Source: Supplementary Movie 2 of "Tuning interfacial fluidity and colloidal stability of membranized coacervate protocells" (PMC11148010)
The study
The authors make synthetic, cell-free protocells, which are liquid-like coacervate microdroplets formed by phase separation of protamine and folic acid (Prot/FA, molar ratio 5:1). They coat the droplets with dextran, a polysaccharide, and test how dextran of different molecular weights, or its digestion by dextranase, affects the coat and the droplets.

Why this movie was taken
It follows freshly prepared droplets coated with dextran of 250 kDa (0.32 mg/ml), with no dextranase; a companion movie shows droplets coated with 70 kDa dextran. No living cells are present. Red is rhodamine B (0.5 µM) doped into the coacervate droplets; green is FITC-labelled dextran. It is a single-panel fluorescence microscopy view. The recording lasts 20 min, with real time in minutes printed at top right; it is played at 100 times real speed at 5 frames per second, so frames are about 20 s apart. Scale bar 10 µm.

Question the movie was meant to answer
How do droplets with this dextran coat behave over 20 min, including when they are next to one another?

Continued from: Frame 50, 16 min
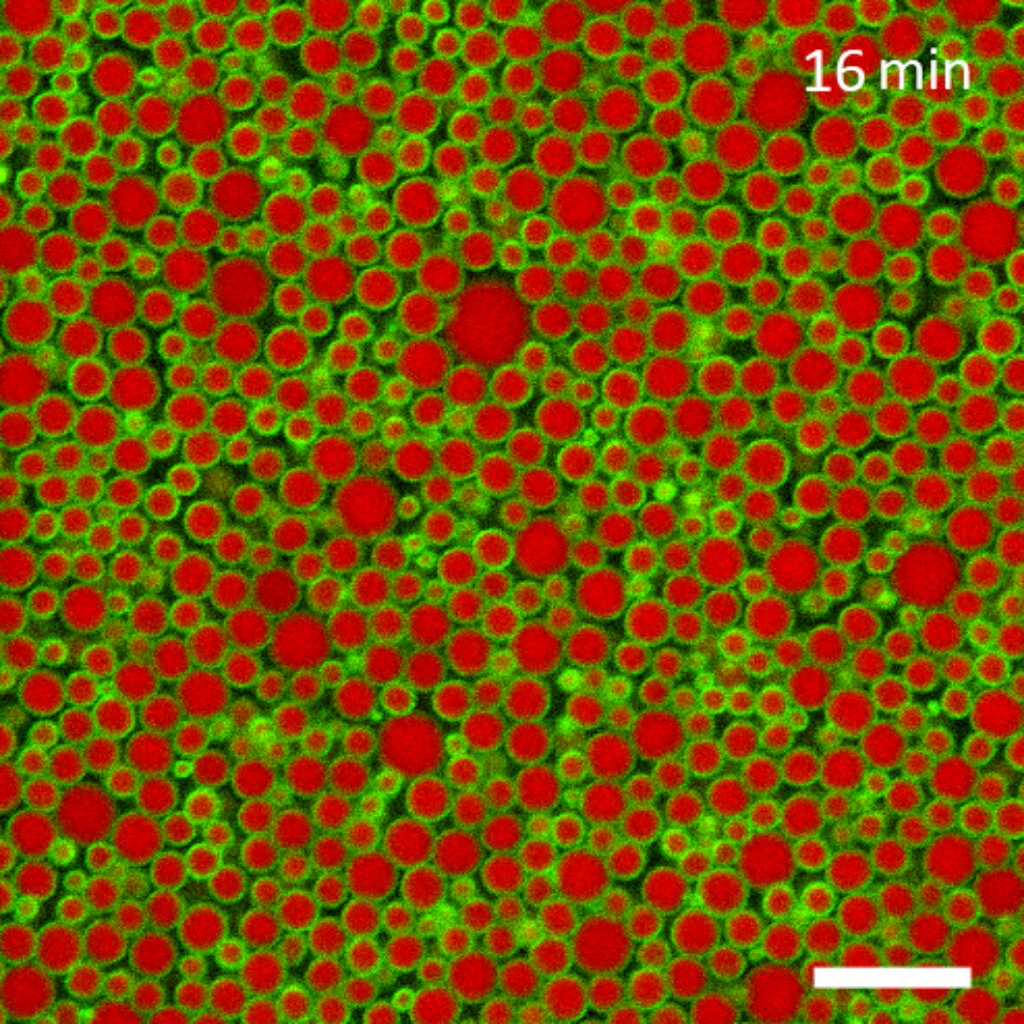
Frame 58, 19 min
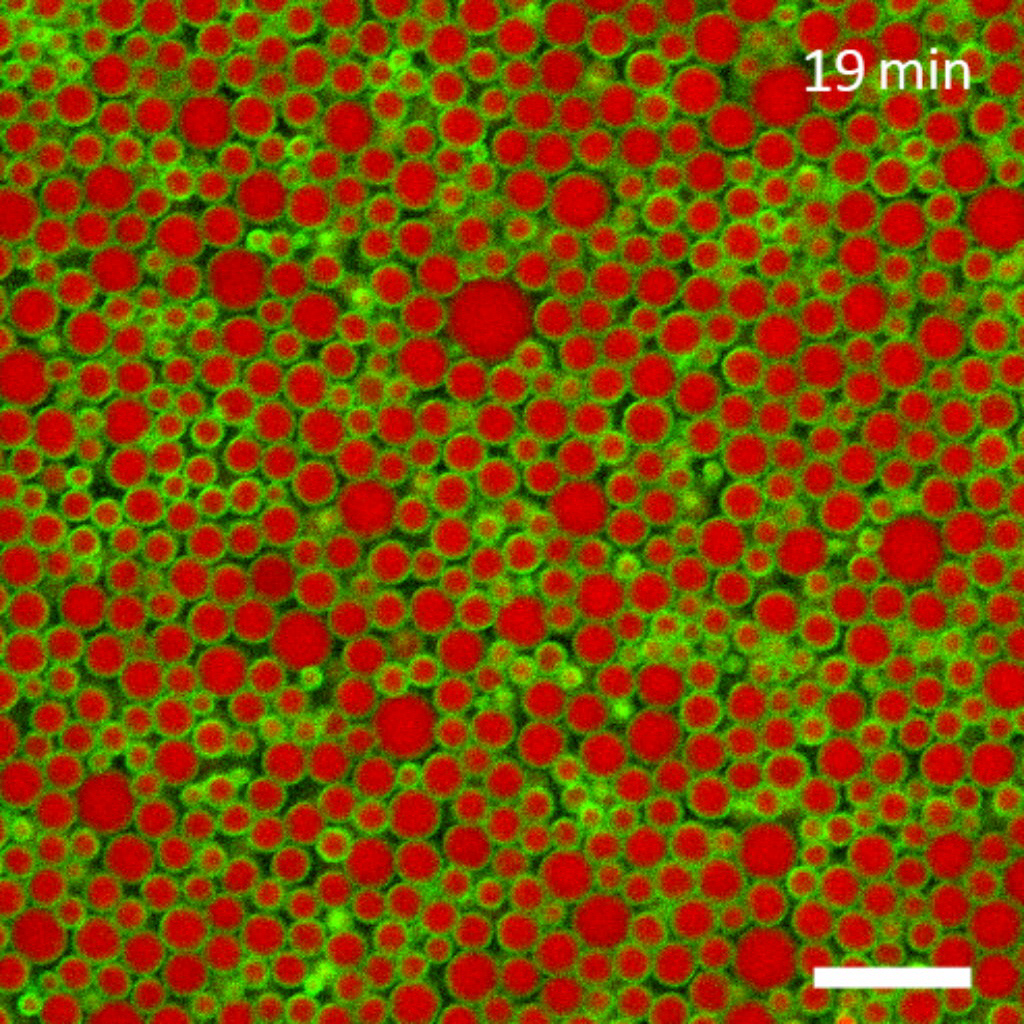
The dextran-coated population reaches 19 min as a crowded but still mobile fluid, with no visible core fusion. The right-hand large droplet barely moves at first, shifts about 2 µm within some 40 s, then stays almost in place for over a minute without growing. A 3.3 µm droplet below the centre travels more than 3 µm in total and keeps its size. Such steps still fit caging by neighbours that occasionally open a space.

The dim droplet and its 3.5 µm partner loosen again, from about 3.8 to 4.8 µm between centres. The dim core, at about 84% of the rhodamine signal of similar-sized droplets, remains distinguishable, so these cores have not joined. In the lower right, a probable pair of about 2.6 and 3.1 µm swings some 45° while staying close, so these coats still permit sliding.

FITC-dextran rims sharpen again after a hazy, out-of-focus spell, and small droplets remain abundant. The coat therefore probably still stabilises the population, most likely by steric hindrance and weak adhesion, although rare fusions among small droplets cannot be excluded.

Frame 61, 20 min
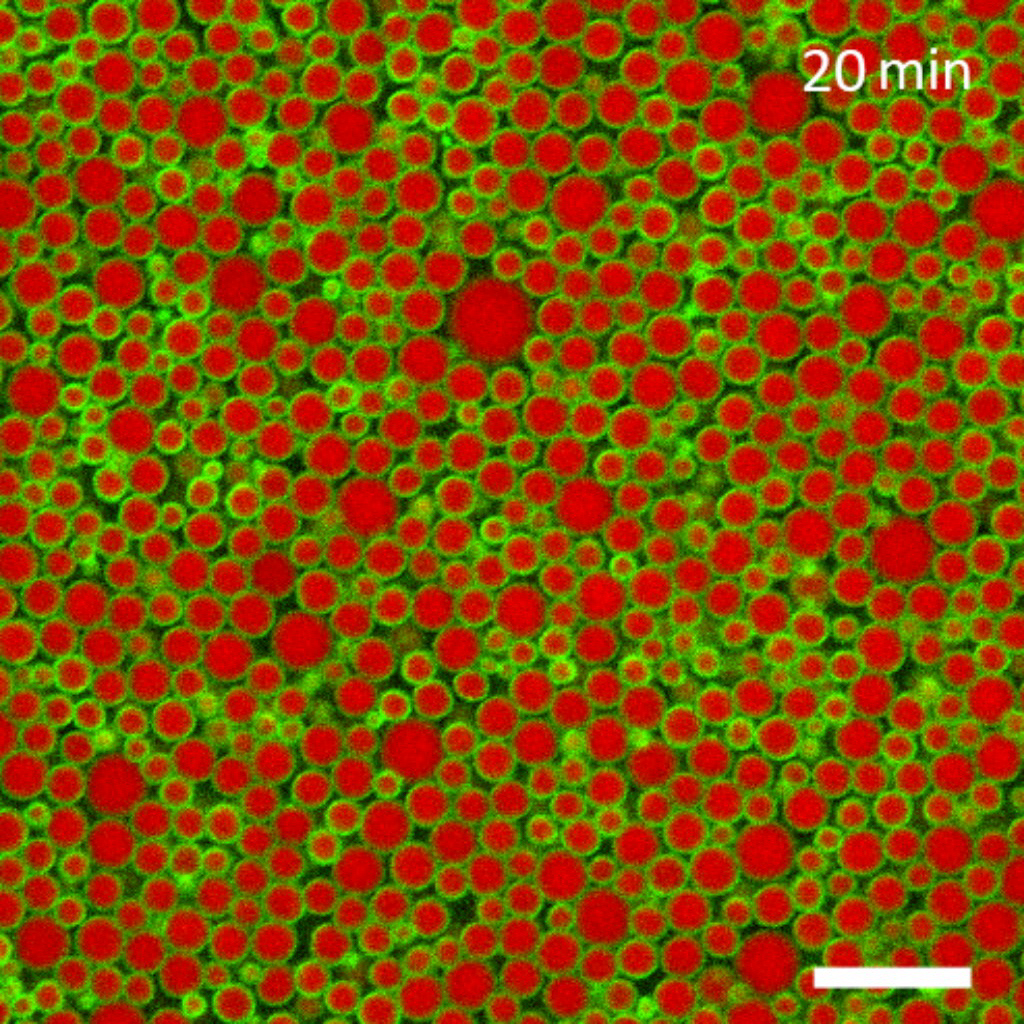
The coated population ends the 20 min as a crowded, mobile layer of separate liquid droplets, with no visible fusion. The lower large droplet drifts about 1.6 µm past new neighbours over roughly a minute, while the right-hand one ends less than 1 µm away; neither grows, so rearrangement still proceeds locally. The dim droplet and its partner change little, with centres about 4.4–4.9 µm apart. The dim core keeps its size but has reached about 86% of the rhodamine signal of similar-sized droplets, up from 63% at time zero. Its liquid has therefore stayed separate while dye slowly evened out, probably through the water.

Midway, large cores look narrow and hazy while small droplets show bright FITC-dextran rims, but the sizes then recover, as expected if the focal plane dips and returns. The central droplet stays near 5 µm and small droplets remain abundant, arguing against extensive coarsening.

The coat thus permits contact, sliding and separation, probably by keeping the liquid cores from bridging. Fusion of two small droplets would widen them only about 1.26-fold, so rare events could be missed, and this movie alone cannot credit chain length.

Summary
Protamine and folic acid condense into liquid droplets that hold rhodamine B, and FITC-dextran gathers at their surface as a coat. At 0 min nearly every droplet already carries a rim, with dextran largely excluded from the core. Droplets in the plane rise from about 240 to 660 by 5 min and 740 by 8 min without visible division, probably because they settle onto the imaged layer. From then on most touch or nearly touch. They make contact, slide around one another, part and change partners, though crowding slows them: droplets wider than 2.5 µm typically move about 1 µm in 20 s early and 0.4 µm late. A few barely move even while the layer is sparse and are probably attached to the floor. I saw no fusion. Mean core diameter stays near 2.1–2.2 µm, and the largest droplets vary with focus but do not grow. The hydrated chains probably form a mobile steric barrier with weak adhesion, which keeps the liquid cores from bridging. The movie does not show this mechanism directly.

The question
Droplets with this coat stay separate for 20 min, even when crowded. The movie answers this clearly for the population: the 3 and 5 min frames show touching droplets with distinct cores and rims, and the 11 and 20 min frames show a packed layer of round droplets without coarsening. A rhodamine-poor droplet stays near a brighter partner for over a minute around 8 min, parts by 11 min and returns by about 13 min, without fusing. Contact is therefore reversible. The answer is partial for rare fusion between small droplets, which 20 s sampling and focus changes could hide. The companion movie of 70 kDa droplets looks very different: dumbbell shapes appear by about 4 min and mean core diameter grows from about 2 to 5.5 µm. In another movie of the study, 250 kDa droplets given dextranase are visibly merging by about 3 min. Together these support a barrier that depends on long, intact chains, though this movie alone cannot show that.

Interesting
1. The coat blocks fusion but apparently not dye. The rhodamine-poor droplet starts at about 63% of the signal in similar-sized droplets and climbs gradually to 75% at 6 min and 86% at 20 min, without growing. Most of the gain comes before it meets its partner, so dye probably crosses the water between droplets. I am confident of the rise, less so of the route; a changing core composition could contribute. In other interface-stabilised coacervates, short RNA also evens out between droplets that do not fuse, while long RNA is held back [PMC11338219]. Whole-droplet photobleaching and separately labelled protamine would test this.

2. Coating looks uneven: one droplet at 3 min has a strong FITC-dextran shell, while rims fade steadily with size, those on 5 µm droplets being less than half as bright as those on 2 µm ones in the sparse early layer. The largest droplet's rim stays faint even when cut at its widest, so oblique cutting is not the whole cause. Dextran supply during assembly or earlier fusion could set coat density. Confidence is moderate; three-dimensional stacks could measure dextran per surface area.

3. Small dextran-rich particles are angular at 0 min, whereas later droplets are mostly round. Their coats may resist rounding and then relax, or they may be aggregates hidden by later arrivals. Confidence is low; tracking single particles in 3D and recovery after bleaching the rim would test this.

